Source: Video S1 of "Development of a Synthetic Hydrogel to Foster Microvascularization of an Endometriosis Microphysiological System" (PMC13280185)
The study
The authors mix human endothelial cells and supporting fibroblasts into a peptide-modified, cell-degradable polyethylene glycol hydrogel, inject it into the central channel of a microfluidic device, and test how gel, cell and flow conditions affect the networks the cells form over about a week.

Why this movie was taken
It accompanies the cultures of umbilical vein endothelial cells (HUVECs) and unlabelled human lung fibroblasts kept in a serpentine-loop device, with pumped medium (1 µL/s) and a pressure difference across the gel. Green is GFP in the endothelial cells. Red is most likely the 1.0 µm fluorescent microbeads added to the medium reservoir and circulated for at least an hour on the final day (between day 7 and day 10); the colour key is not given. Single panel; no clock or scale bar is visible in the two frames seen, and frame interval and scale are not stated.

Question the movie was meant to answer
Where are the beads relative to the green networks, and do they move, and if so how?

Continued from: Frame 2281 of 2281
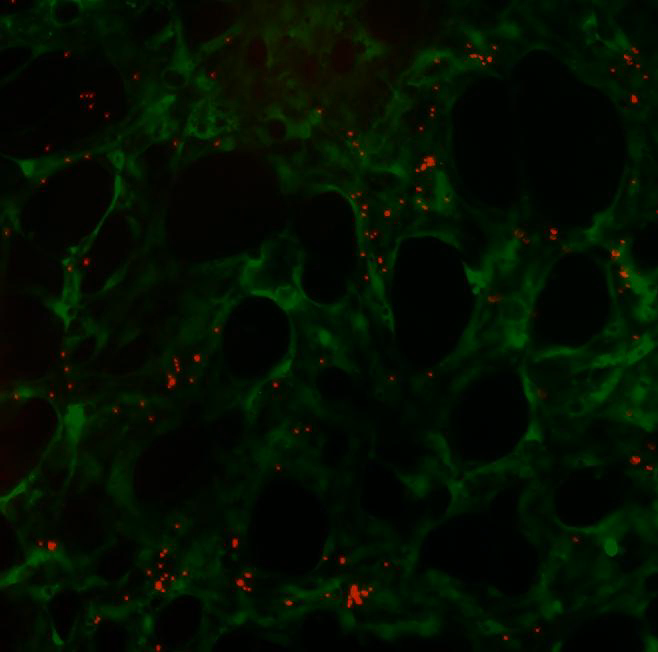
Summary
Human endothelial cells have built a merged network around rounded GFP-free islands, and circulated beads test whether medium can pass through it. The device's pressure difference should push medium through any connected channels, carrying loose beads and leaving stuck ones behind.

Of roughly 130 presumed beads, more than 100 stay in place relative to one another from frame 1 to 2281. In any stretch about ten single beads travel, slowly and unevenly. Three of them share one long route. They pass the resting pair (by frames 46, 505 and 1549), round the island above, climb the bridge between the tall islands and go on toward the largest island. The first rounds the island by the left in about 1,380 frames, and the other two by the right in about 200. The second joins a bead row near frame 1385, the first stops beside a resting bead near frame 1861, and both appear to stay. The third is still travelling at the end. Other beads follow one another along the left-hand islands and near the right-hand edge.

Held beads shift together by just under one bead width while GFP stays fixed. The GFP layer is therefore probably a still image, so its constancy cannot exclude remodelling or cell migration.

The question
The movie answers this largely. Nearly all beads overlie GFP-positive endothelium or border the islands, and four rest inside one island. Most are held, singly or in clumps. A minority moves one by one, at best about one bead width every few frames. Beads that travel far all end nearer the same side of the field, and one bead's brief reversal (frames 21–37) is the only clear exception. Successive beads retrace each other's route to within about a bead width, and the paths split around an island and rejoin.

This fits weak flow along lasting, branching paths better than chance carriage by unlabelled fibroblasts or migrating endothelial cells, which nevertheless remains possible. The movie does not show beads enclosed in lumens or give their speed, because depth, scale and frame interval are missing. The colour key also remains an inference.

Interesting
First, beads arriving by one path take opposite sides of the round island, and the left side takes about seven times longer. Its path is only two to three times longer, so the bead was also about three times slower. I am sure of the difference, but only one bead took the left side, so weaker flow there cannot be told from wall contact. More beads, with flow stopped and then reversed, would separate these and cell carriage.

Second, four beads rest within the upper left GFP-free island throughout. Intact gel should exclude them, so they may lie in a cavity, in a fibroblast, or above or below the island. Their persistence is clear; their depth is not. Fibroblast labelling, a soluble dextran and optical sections would tell.

Third, capture depends on place. Three beads pass the resting pair without lasting capture, yet two stop beside held beads near the largest island, and another creeps into the lower clump by about frame 2173. Attachment may range from loose wall contact to uptake. I am fairly sure of the two stops, and unsure whether the bead that later emerges from the lower clump is the one that entered. Endosome and junction labelling, plus stepwise increases in flow, would show which beads are internalised and which detach.

